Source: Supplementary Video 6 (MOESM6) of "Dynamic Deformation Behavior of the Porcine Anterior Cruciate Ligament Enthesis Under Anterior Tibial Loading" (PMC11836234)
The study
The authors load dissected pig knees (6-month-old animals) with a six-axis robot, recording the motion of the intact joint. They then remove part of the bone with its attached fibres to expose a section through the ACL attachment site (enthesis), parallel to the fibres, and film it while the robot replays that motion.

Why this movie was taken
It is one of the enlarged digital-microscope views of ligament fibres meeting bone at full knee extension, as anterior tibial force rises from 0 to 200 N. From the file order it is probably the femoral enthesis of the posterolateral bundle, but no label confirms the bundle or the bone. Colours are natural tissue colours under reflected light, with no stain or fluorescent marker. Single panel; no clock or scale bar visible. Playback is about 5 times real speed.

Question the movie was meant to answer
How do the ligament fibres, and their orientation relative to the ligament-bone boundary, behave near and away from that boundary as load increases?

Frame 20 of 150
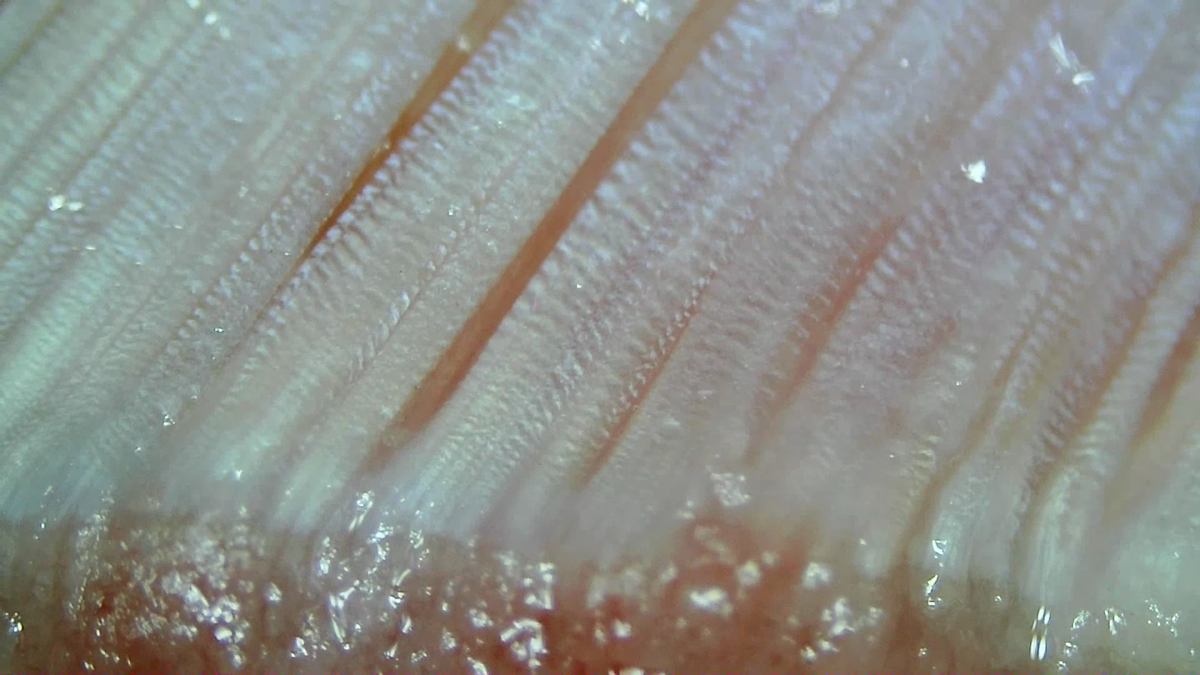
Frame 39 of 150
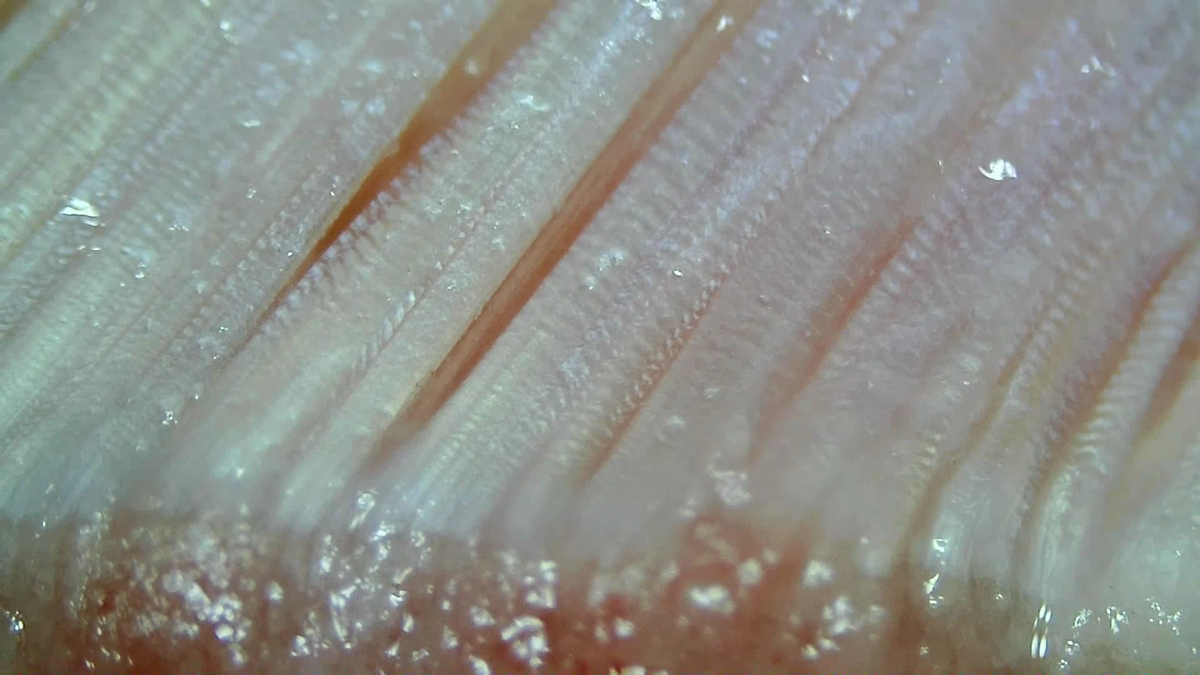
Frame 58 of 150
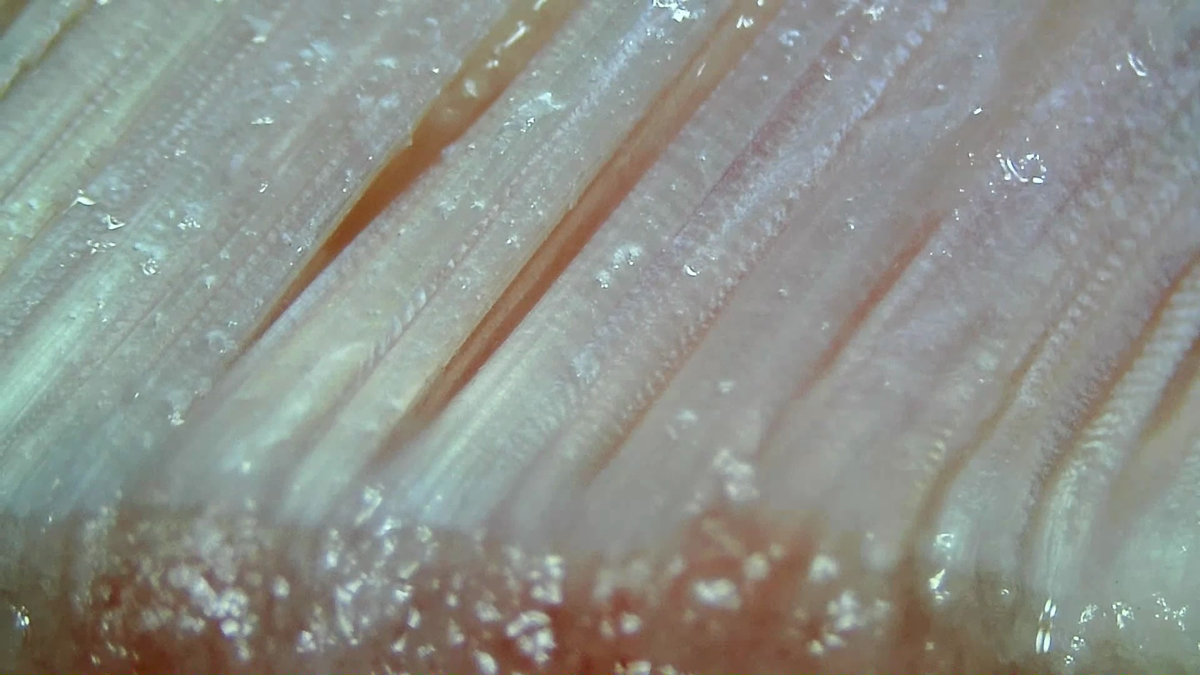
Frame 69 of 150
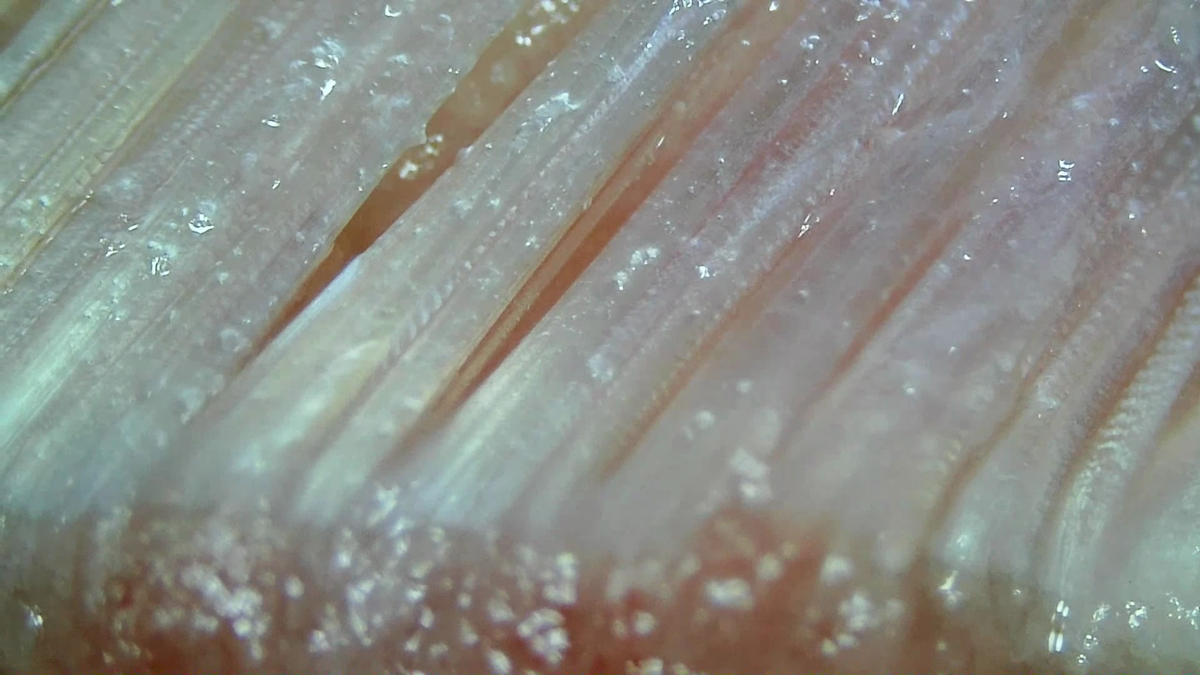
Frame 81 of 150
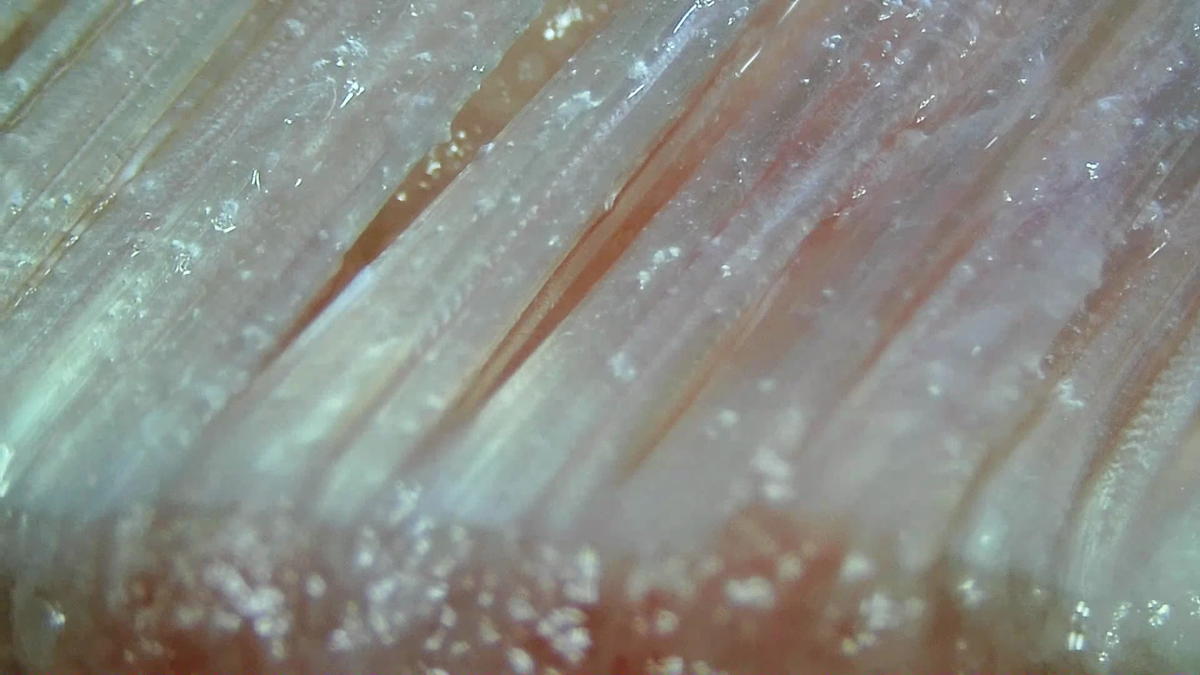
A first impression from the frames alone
The left cleft opens, then narrows while bone and ligament travel together. Seen: the cleft widens until about frame 69. It then narrows steadily to the end because its left edge keeps moving toward its right edge, while the central cleft stays open. Inference: fascicles on the left turn or take up slack later than their neighbours, so adjacent parts of one attachment pass load in sequence and shear against each other. A depth change between the two edges could mimic part of this, because focus also changes.

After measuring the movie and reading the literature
Gap between ligament strands opens, then partly closes
In one loaded pig knee ligament, one gap between two fibre bundles near the bone widens and then narrows while the next gap keeps widening, but the specimen also moves in depth and fluid in the gap shifts, so the movie cannot show whether the bundles really take up load one after another.

The decisive tests cannot be run here: the movie gives no depth, no repeat cycle and no load per bundle. What follows is one cleft of two measured, in one specimen and one loading ramp.

The movie shows ligament bundles entering bone, with fluid-filled slits between some. The first reader saw the left slit open and then narrow while the central one stayed open. That is correct. In bone-fixed coordinates the left slit grows from 12 to 44 pixels by frame 62 and falls to 17 at one height, with the same sequence at two others. The central slit grows from 23 to 55.

Tissue texture agrees in direction. From frames 20 to 60, tissue right of the slit moves 6-7 pixels further across the fibres than tissue left of it, well away from the edges as well as nearby, although the near-edge value alone is not significant. From 63 to 149 the two sides converge by 12.9 pixels at the margins, but by only 5.4 and 3.9 further away (outer bins in a check give 2.2 to 5.7). The opening is therefore whole-bundle motion, while most of the closing belongs to the slit's margins. At one height both edges close in, not only the left.

Two confounders were missing from the first reading. At frames 61-63 the slit changes colour, bubbles appear, and an edge jumps several pixels while nearby tissue moves about 1.5, as if a fluid film broke. And the specimen moves in depth: the bone loses focus, the two sides of the slit come into focus at different times, and the bone image shrinks by 2-3%. Read as tilt, that shrinkage rises in step with the narrowing (r=0.993, six points, both monotonic). This counts against a confident reading. The central slit's opposite behaviour rules out uniform magnification, not uneven depth.

The best reading is that bundles with different slack straighten at different times, with the late narrowing exaggerated by tilt, rolling margins and fluid. Slack as the cause is inferred. Load passing from one bundle to the next is untested, and axial differences after the reversal are only about 3 pixels, so late shear along the fibres is not supported.

None of four other movies repeats the sequence by inspection; one shows a slit simply closing. Figure 5c,d shows the start and end states of this specimen without comment on the slits, and the cut plane is in Figure 2. The authors measured fibre angle only in another bundle and only when in focus. Unequal loading across the ACL attachment and fascicle sliding in tendon are established. What remains new is the transient slit, if stereo imaging over repeated cycles confirms it.

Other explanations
1. Tilt, rolling of the cleft margins or depth parallax accounts for most of the late narrowing (about 35%). For: bone image shrinks 1.7% in x and 3.2% in y, frames 63-149; if read as tilt it reaches about 10.5 degrees, and the inferred tilt tracks narrowing with r=0.993 (6 points, both monotonic, so weak evidence). A 12.5 px shift would need a depth step of only about 68 px (about 260 µm). Bone sharpness falls 6.5 to 1.05 then recovers to 2.4; the left group is sharpest near frame 75, middle and right first peak near 55-66. Motion concentrated at the margins fits rolling. Bone slide starts just before the reversal. Against: the central cleft keeps opening, so the effect must differ in sign between clefts; shrink may be recession.
2. Fluid film change alone (about 10%). For: abrupt edge jump, colour change and bubbles at 61-63; at y=200 the edges close 27 px but near-edge tissue only about 13. Against: tissue texture still converges; at y=250 and y=300 edge closing (14 and 7-8 px) does not exceed tissue motion.
3. True sequential load transfer with interfascicular shear (about 5% as demonstrated here). Axial differences across the left cleft after frame 63 are only about 3 px (L1 -0.9, M -3.9, summed), which speaks against much late sliding along the fibres; load untested.
4. Drift, splice or noise: rejected. Two bone trackers agree within a few px and return checks pass.

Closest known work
Nearest opened: PMC4348375 (passages). Same: different parts of one human femoral ACL attachment carry very unequal load in anterior drawer (central 82-90%, posterior fan-like 11-15%) and posterior fibres slacken in flexion. Differs: sequential cutting, no imaging of neighbouring fascicles during a ramp.
PMC7935645 (opened, passages): low-stiffness interfascicular matrix permits fascicle sliding and non-uniform loading in tendon. Differs: tendon, isolated samples, no enthesis, no cleft reversal.
PMC11836234 (source, opened): same specimen, crimp loss, straight fibres; no cleft account.
PMC5015572, PMC4943914: openings seen in search only, not opened.
Left as new, if real: a transient cleft between two PLB fascicle groups that the 0 and 200 N stills miss. Five searches found no report of it; they match titles and abstracts only.

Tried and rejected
Cumulative dense optical flow underestimated motion at cleft edges versus kymographs; used only for bone motion. Threshold traces at y=160 (bubbles) and central y=320 (split stripe) were unstable and not used. A mechanical snap at 61-62 was considered; nearby tissue barely jumps, so fluid is more likely. My first reading, that near-margin convergence represents whole fascicle groups turning, was narrowed after a check: convergence falls to 4-5 px away from the cleft. The tilt test did not exclude parallax and is compatible with it.

